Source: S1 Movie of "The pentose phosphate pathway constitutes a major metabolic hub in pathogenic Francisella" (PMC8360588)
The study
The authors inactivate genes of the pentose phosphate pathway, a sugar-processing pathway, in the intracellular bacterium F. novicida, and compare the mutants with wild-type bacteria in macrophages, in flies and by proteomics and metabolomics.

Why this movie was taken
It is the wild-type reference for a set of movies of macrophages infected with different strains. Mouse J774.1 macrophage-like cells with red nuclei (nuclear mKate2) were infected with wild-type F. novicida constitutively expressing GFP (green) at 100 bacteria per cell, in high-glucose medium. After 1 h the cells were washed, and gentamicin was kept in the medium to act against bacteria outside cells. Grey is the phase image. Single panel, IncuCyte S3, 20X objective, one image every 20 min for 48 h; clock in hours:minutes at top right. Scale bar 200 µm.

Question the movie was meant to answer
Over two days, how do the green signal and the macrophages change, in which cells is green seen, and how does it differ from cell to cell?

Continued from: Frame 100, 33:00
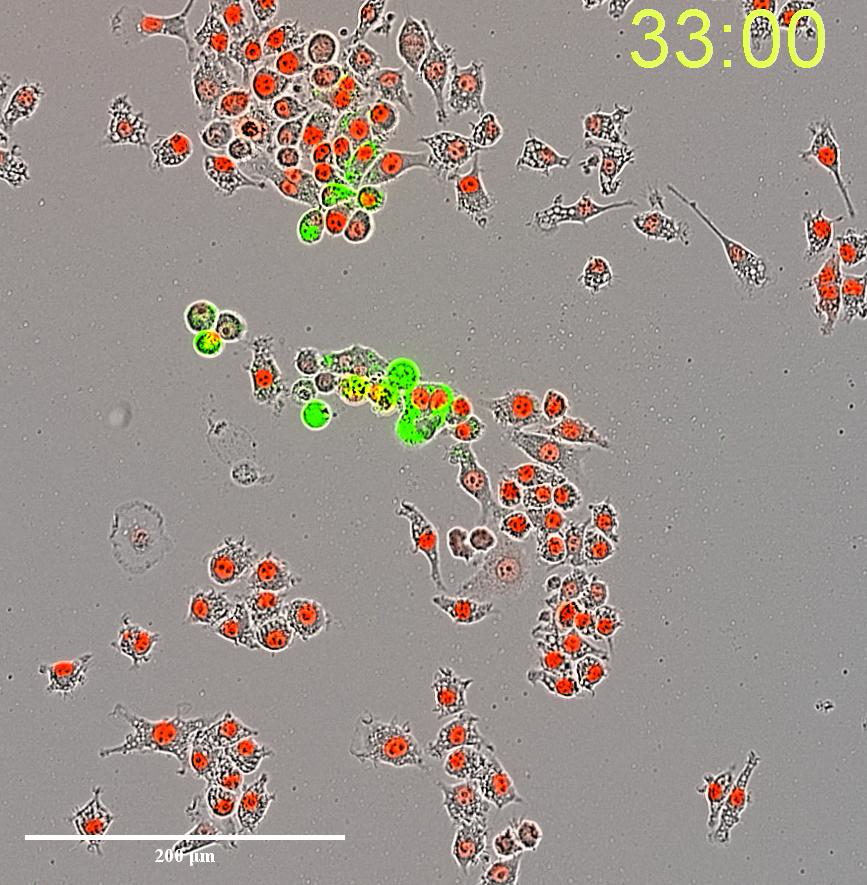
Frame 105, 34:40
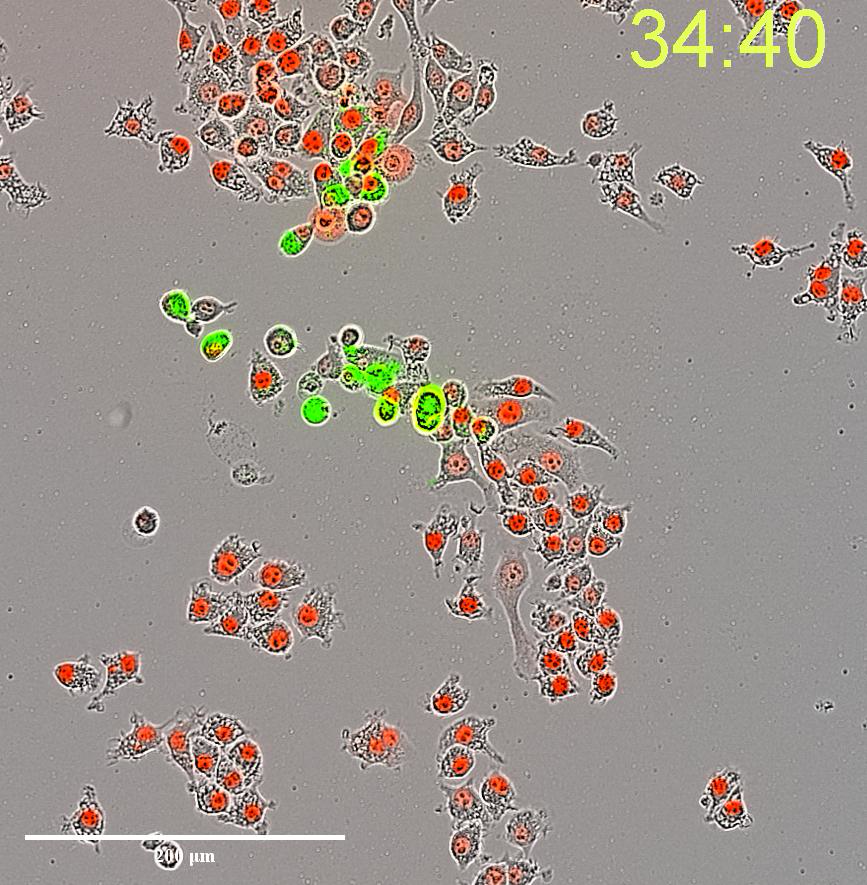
Contact with infected cells now seems to cost neighbours their lives. In the large cluster, three mKate2-positive macrophages touching or close to GFP-bright cells balloon between 34:00 and 34:40, and their mKate2 spreads from the nucleus through a pale, swollen body. Compact mitotic cells do not look like this, so lytic death is likely. Little GFP in them suggests that few bacteria suffice, as when AIM2 triggers pyroptosis, although that mechanism is unproven.

The binucleate macrophage keeps both nuclei until 34:00, then within 20 minutes contracts into an oval GFP-rich body without distinct mKate2 nuclei. This could be death or mitotic entry masked by GFP. Nearby, a strongly infected cell disappears by 34:00 as GFP fills part of the elongated macrophage beside it, favouring rupture with uptake. The sphere then loses its outline against that cell.

In a separate trio, patchy GFP strengthens in one cell, probably through bacterial growth. Two distant GFP-dark macrophages round up at 33:40 and form pairs by 34:00.

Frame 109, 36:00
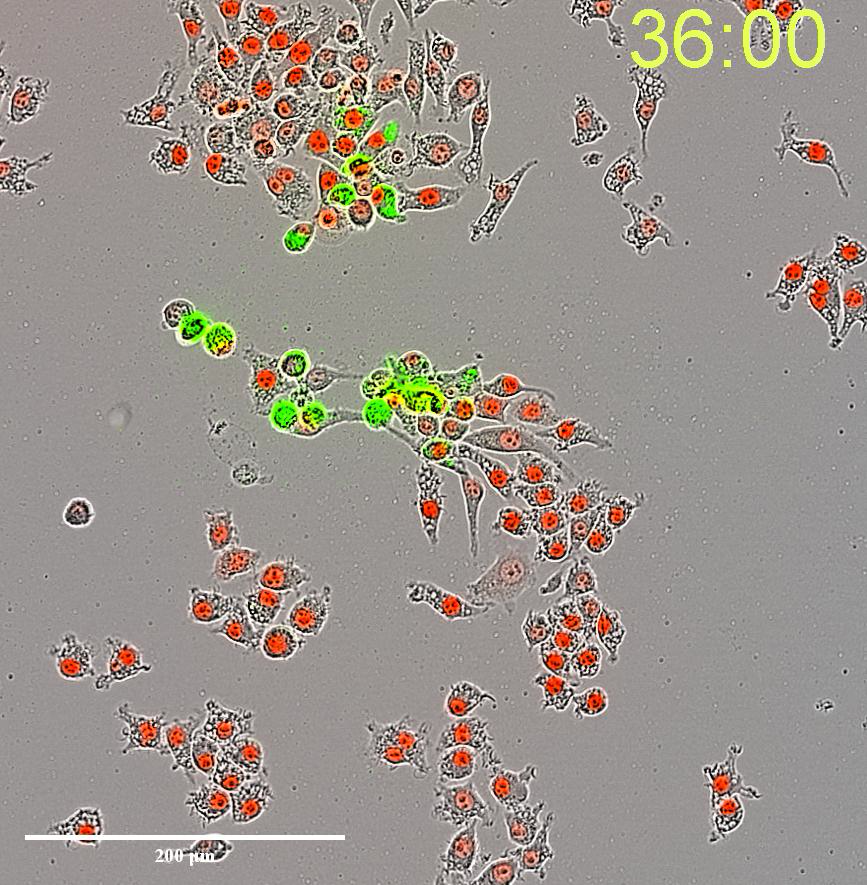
Dying and dividing now look easier to tell apart. In the large cluster, two of the ballooned macrophages lose mKate2 from their swollen bodies between 35:00 and 35:40, leaving pale outlines with small mKate2-positive nuclear remnants or neighbouring nuclei. This leakage strengthens the case for lytic death; pyroptosis remains only one candidate.

The binucleate macrophage takes another course: its oval body becomes two-lobed at 35:00 and spreads by 35:20. Together with mKate2 mixed through it, this favours mitosis over the death I considered earlier. No two daughters separate, however, and by 36:00 a single large GFP-rich body lies there, so cytokinesis may have failed a second time.

The surrounding group continues to reshuffle. By 36:00 a GFP-rich cell with mottled mKate2 sits beside the old nucleus-free body, a second smooth sphere appears without clear mKate2, probably another failing host, and a spread neighbour gains GFP patches, suggesting further bacterial transfer. Faint specks in the medium at 35:40 hint at a release whose source I cannot identify.

Away from it, a GFP-dark macrophage rounds at 35:00 and forms a pair by 35:40, so uninfected-looking cells still renew the culture.

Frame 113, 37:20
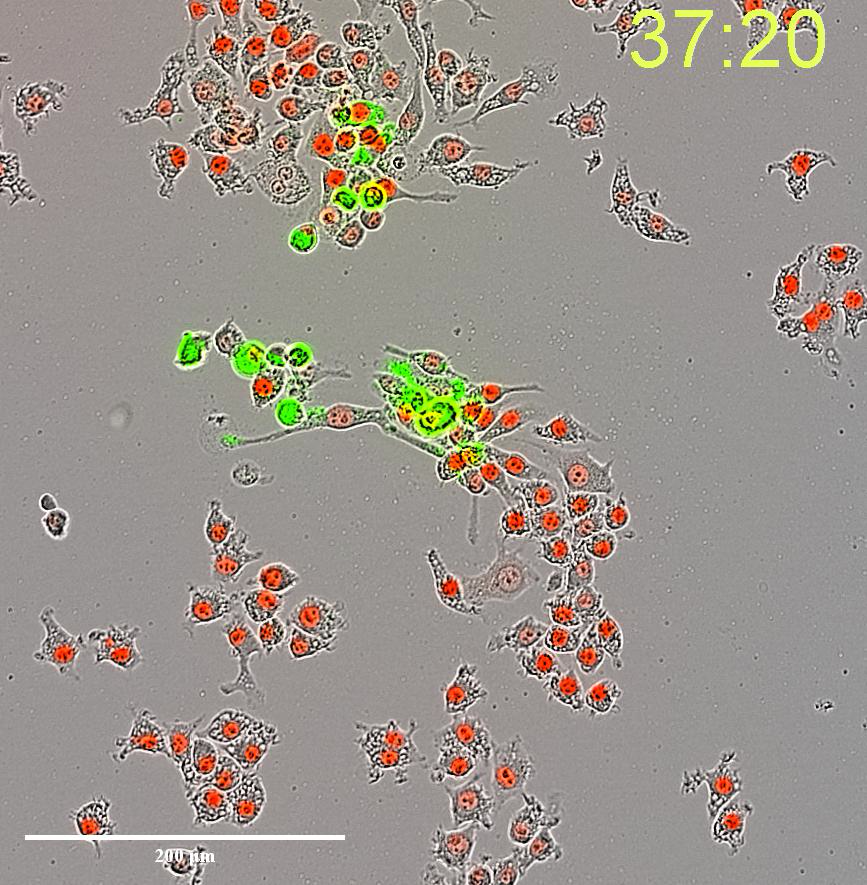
Macrophages now seem to be carrying bacteria away from the infected group as well as dying in place. Beside the old nucleus-free body, the rounded, GFP-rich cell with mottled mKate2 is gone by 36:20, replaced by GFP patches around a pale nucleus in the long-tailed macrophage. Rupture with uptake could explain this, or the infected cell may itself have re-spread. By 37:20 this macrophage extends a long process to the old ghost, with GFP at its tip, so its motility could carry bacteria beyond immediate neighbours.

In the left-hand chain, one loaded cell swells by 36:40, its mKate2 confined to one edge, as expected of a failing host. Its partner becomes angular and mKate2-free, probably a collapsing corpse.

In the large cluster, a GFP-dark macrophage with two nuclei balloons at 37:00 as mKate2 floods its body, and by 37:20 it is a pale shell around two empty nuclear outlines. Lytic death has thus reached a cell with no visible bacteria, from undetected infection or signals from dying neighbours. Yet a rounded GFP-dark macrophage touching bright cells divides into an mKate2-positive pair by 37:00, so contact does not inevitably kill. Farther away, other GFP-dark cells also divide.

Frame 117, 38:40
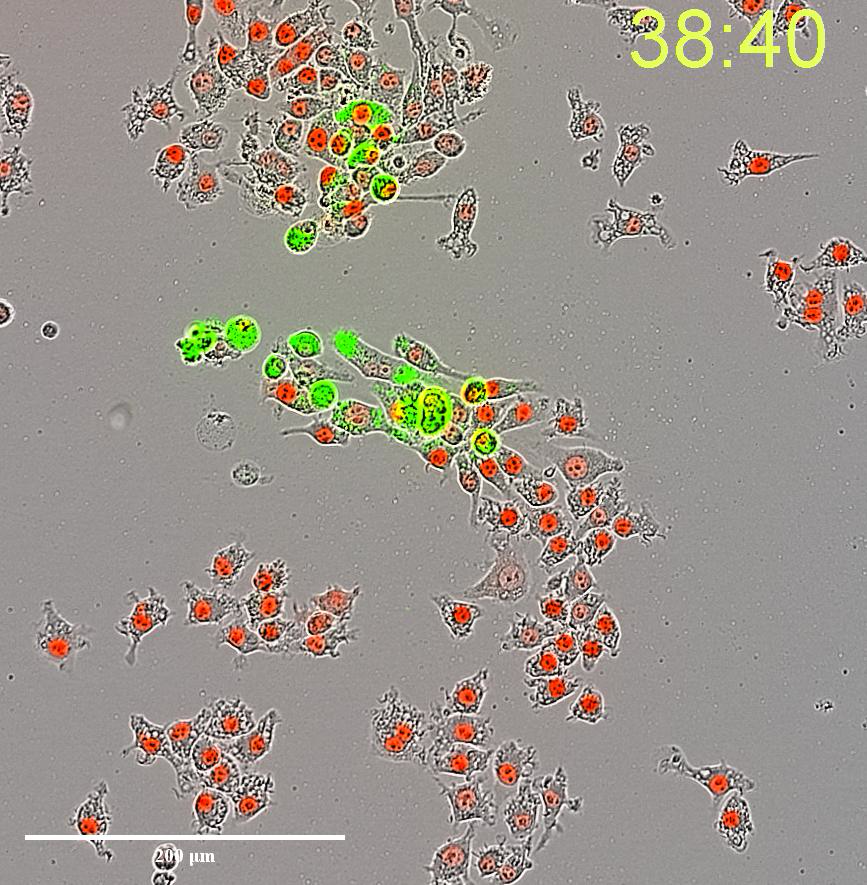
Another infected host bursts while living macrophages move and sort infected material. In the large cluster, a rounded GFP-filled cell is intact at 37:40; by 38:00 it has become speckled amid a faint GFP haze, leaving only small patches on neighbours by 38:40. A collapse this quick favours lysis with release of bacteria and uptake by neighbours.

In the left-hand chain, the GFP-dark macrophage that wedged between the corpse and the swollen host pulls away with both by 37:40. The corpse then deforms into lobes against it, suggesting attempted engulfment.

The long-tailed macrophage withdraws its process by 38:20, just after a GFP-dark cell meets the tip. That cell shows no clear GFP, so bacterial transfer there now looks unlikely. Another macrophage instead elongates toward the chain with dense GFP at its leading end, so movement can still carry bacteria.

GFP-dark macrophages divide beside the large cluster and farther away, forming pairs at 38:20.

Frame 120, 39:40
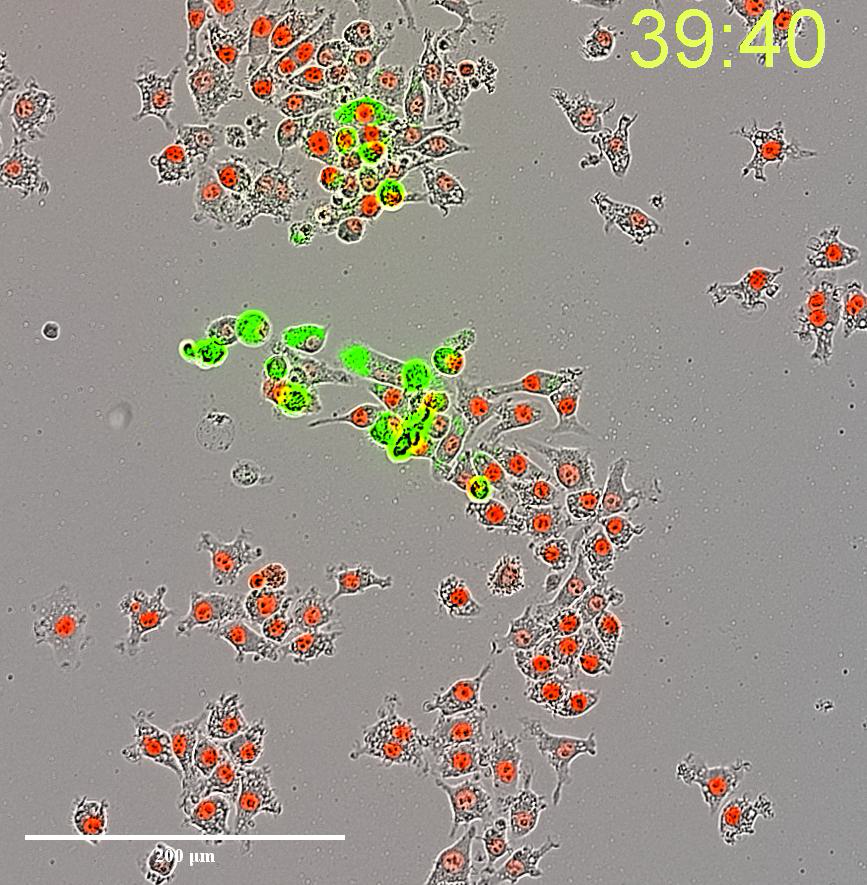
A heavily infected macrophage at the large cluster's edge bursts, releasing its contents as openly as the first loaded daughter did at 23:00. The cell is a tight, GFP-filled sphere at 39:00; by 39:20 a spray of fine specks, some GFP-positive, fills the gap toward the left-hand chain, and only a shrunken remnant is left. By 39:40 the spray has gone. Rapid membrane failure fits lysis, probably with bacteria and debris scattering into the gentamicin-containing medium. No nearby macrophage clearly gains GFP yet, so release does not immediately create new visible infections.

In the central group, the large GFP-rich body with mottled mKate2, probably the former binucleate macrophage, stretches into a narrow, textured mass as neighbours move around it, while a smoother GFP-filled sphere forms or emerges beside it. Deformation, engulfment or collapse could explain this.

In the left-hand chain, the GFP-dark macrophage still touches the lobed corpse without visible GFP uptake. Below the central group, a GFP-dark, spread macrophage shrinks by 39:20 into a granular body with mKate2 diffuse through it, more like death than simple retraction, from undetected infection or unrelated stress.

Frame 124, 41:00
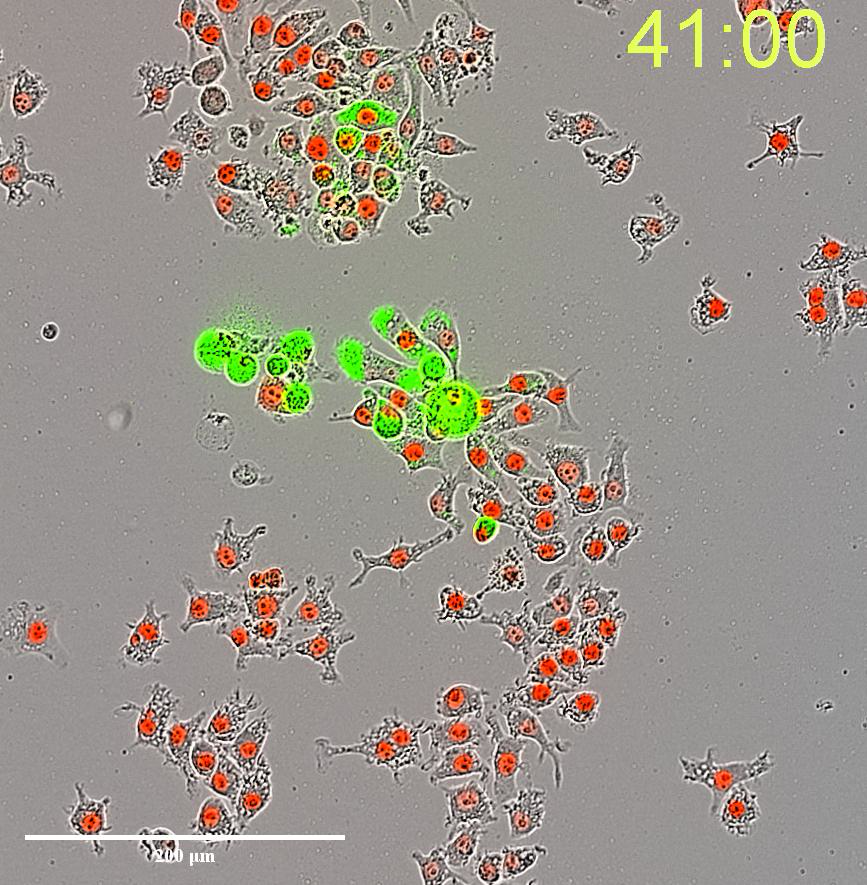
Heavily infected macrophages are failing in several places, but bursting is not the only outcome. In the central group, the narrow, GFP-rich mass shortens into a club, rounds up by 40:40, then balloons by 41:00 into a huge sphere with only small mKate2 remnants. Such rapid swelling suggests loss of osmotic control and makes a dying host the better reading of the earlier mass. If it is the former binucleate macrophage, its repeated failure to divide may have left it unusually large as well as heavily loaded.

In the large cluster, a rounded GFP-filled macrophage intact at 40:20 gives way by 40:40 to GFP patches over neighbours, probably lysis with uptake. The left-hand chain's lobed corpse becomes a sphere, and fine GFP specks scatter above the chain at 41:00, although their source is unclear.

By contrast, a rounded, infected macrophage above the central group re-spreads by 40:00 and elongates with GFP at its far end and an intact nucleus. An adjacent macrophage touching the swollen sphere gains GFP by 41:00. Distant GFP-dark cells still divide.

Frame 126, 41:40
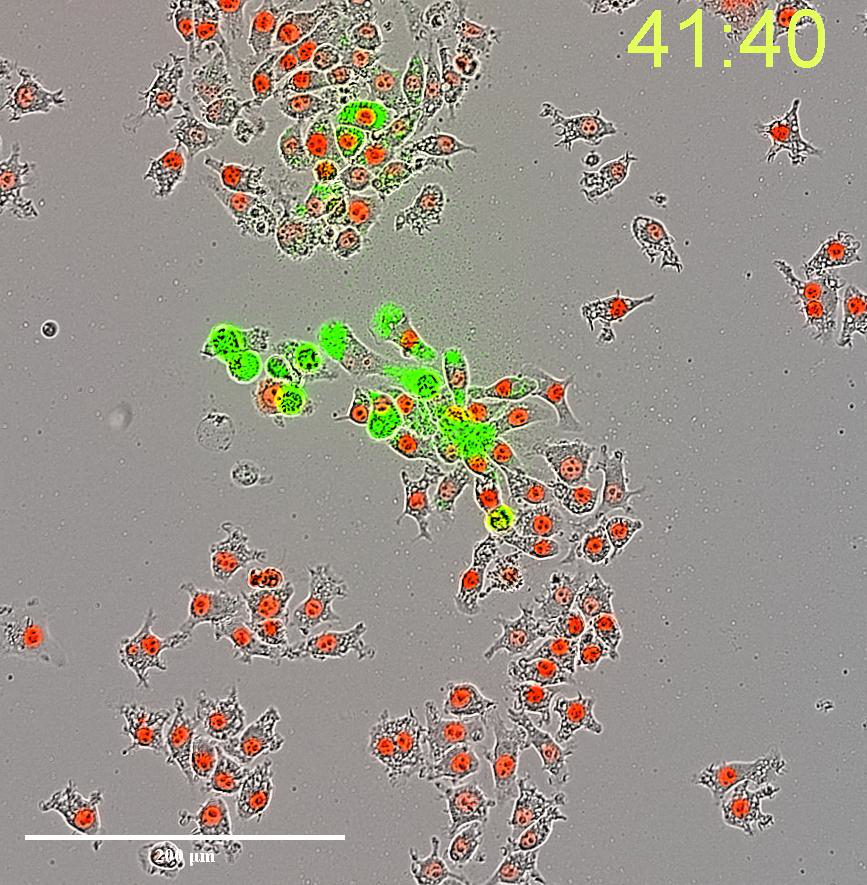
The swollen sphere in the central group now fails, and its contents stay largely within reach of living macrophages. It is still inflated at 41:20, but by 41:40 it has become a ragged, GFP-dense mass ringed by macrophages with clear mKate2 nuclei. Fine specks also spread through the medium toward the large cluster. Swelling followed by collapse within 20 minutes fits lysis. Bacteria scattered into the medium should meet gentamicin, whereas those in the dense remains may be shielded and available for engulfment. Uptake is not yet clear, because GFP over the touching cells could be overlap.

The speck cloud above the left-hand chain is gone by 41:20 while the end sphere has shrunk, making that cell the likely source.

Below the central group, a small rounded infected macrophage keeps mKate2 separate from GFP until 41:20; by 41:40 the two are mixed throughout it. Nuclear-envelope opening in mitosis or failing nuclear integrity would look alike here.

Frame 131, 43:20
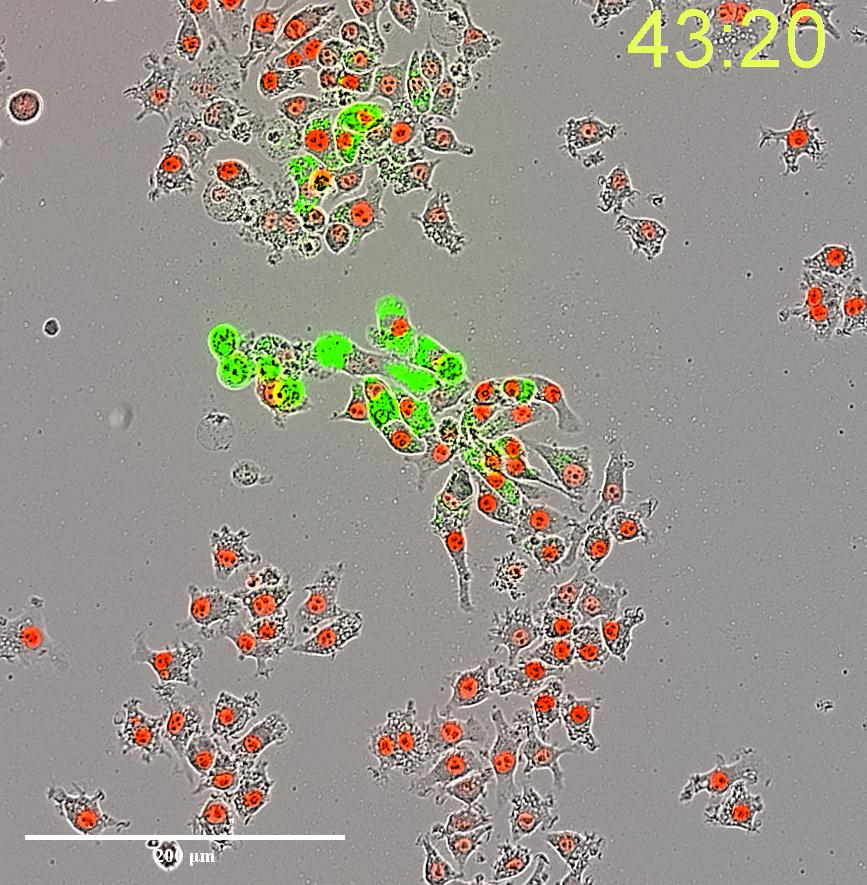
Living macrophages now clear and divide up the burst host's remains. The dense mass breaks into patches by 42:00 and is largely gone by 42:20; surrounding cells with intact nuclei then carry dimmer GFP patches. The clearest sign of uptake is a smooth, GFP-poor inclusion like the one the binucleate macrophage had carried: by 42:20 it sits beside the pale nucleus of a macrophage that lacked it before the burst, and it moves with this cell. Engulfment thus explains the GFP patches better than overlap, and the burst sphere was probably the binucleate host. Dimming could mean digestion as well as dilution, so bacterial survival is uncertain.

The small infected macrophage with mixed mKate2 and GFP vanishes by 42:00 without a recognisable GFP-filled pair, favouring death over mitosis. In the left-hand chain, a GFP-filled body collapses as fine GFP specks appear nearby at 42:00, then thin out by 42:20, consistent with another lysis. Above the central group, two macrophages gain more widespread GFP; the upper one still keeps a clear nucleus.

In the large cluster, two macrophages with little GFP swell into pale balloons, extending the suspected lytic deaths there. Away from infection, a GFP-dark macrophage rounds at 42:40 and forms a pair by 43:00.

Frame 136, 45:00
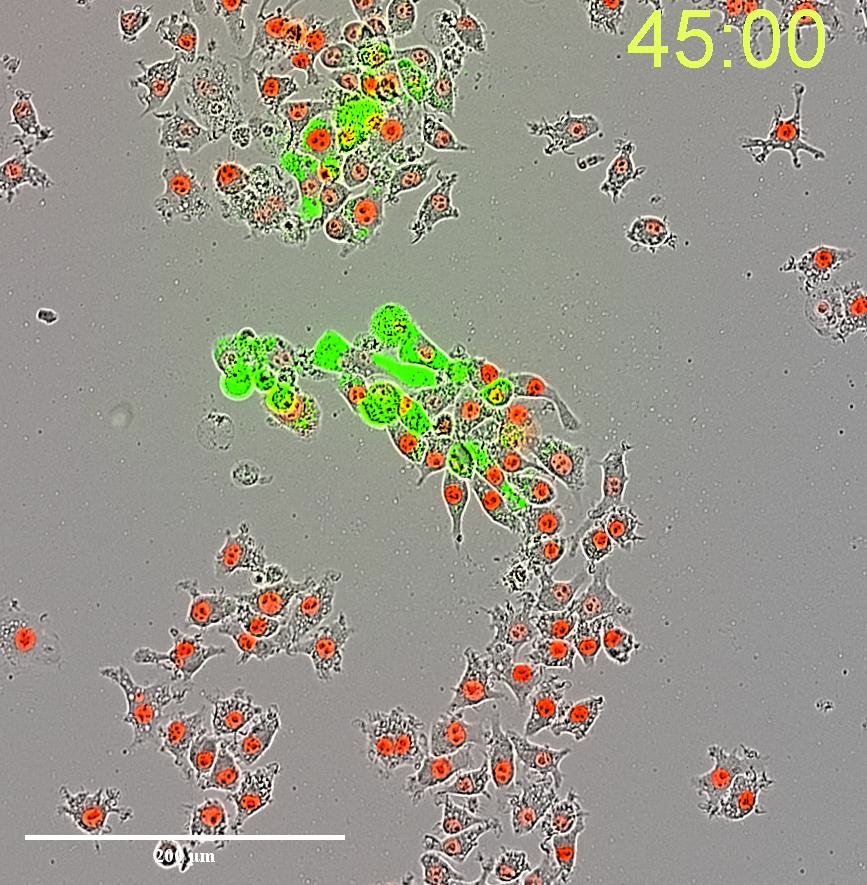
Macrophages that carried a large bacterial load with intact nuclei now fail one after another. The upper macrophage above the central group keeps a distinct nucleus until 44:20, then swells by 44:40 into a GFP-filled sphere with only an mKate2 remnant, so its long tolerance ends within about 20 minutes. A loaded cell below it enlarges into a similar sphere by 45:00. This repeats the swelling that preceded the earlier burst, but neither has ruptured yet. In the left-hand chain, a persistent GFP-filled sphere breaks into a mottled mass, probably a late corpse giving way.

Heavy load is again not required. Right of the central group, a macrophage with modest GFP becomes a granular body by 44:00 with mKate2 spread through it. Far from visible infection, a GFP-dark macrophage balloons at 44:20 and becomes a pale ghost, from undetected bacteria or unrelated stress.

The macrophage that took up the smooth inclusion rounds up as its GFP strengthens. Bacteria engulfed with the remains may be growing in this scavenger, though further uptake from the cells around it would look alike. A distant rounded GFP-dark cell divides by 43:40, and both daughters spread.

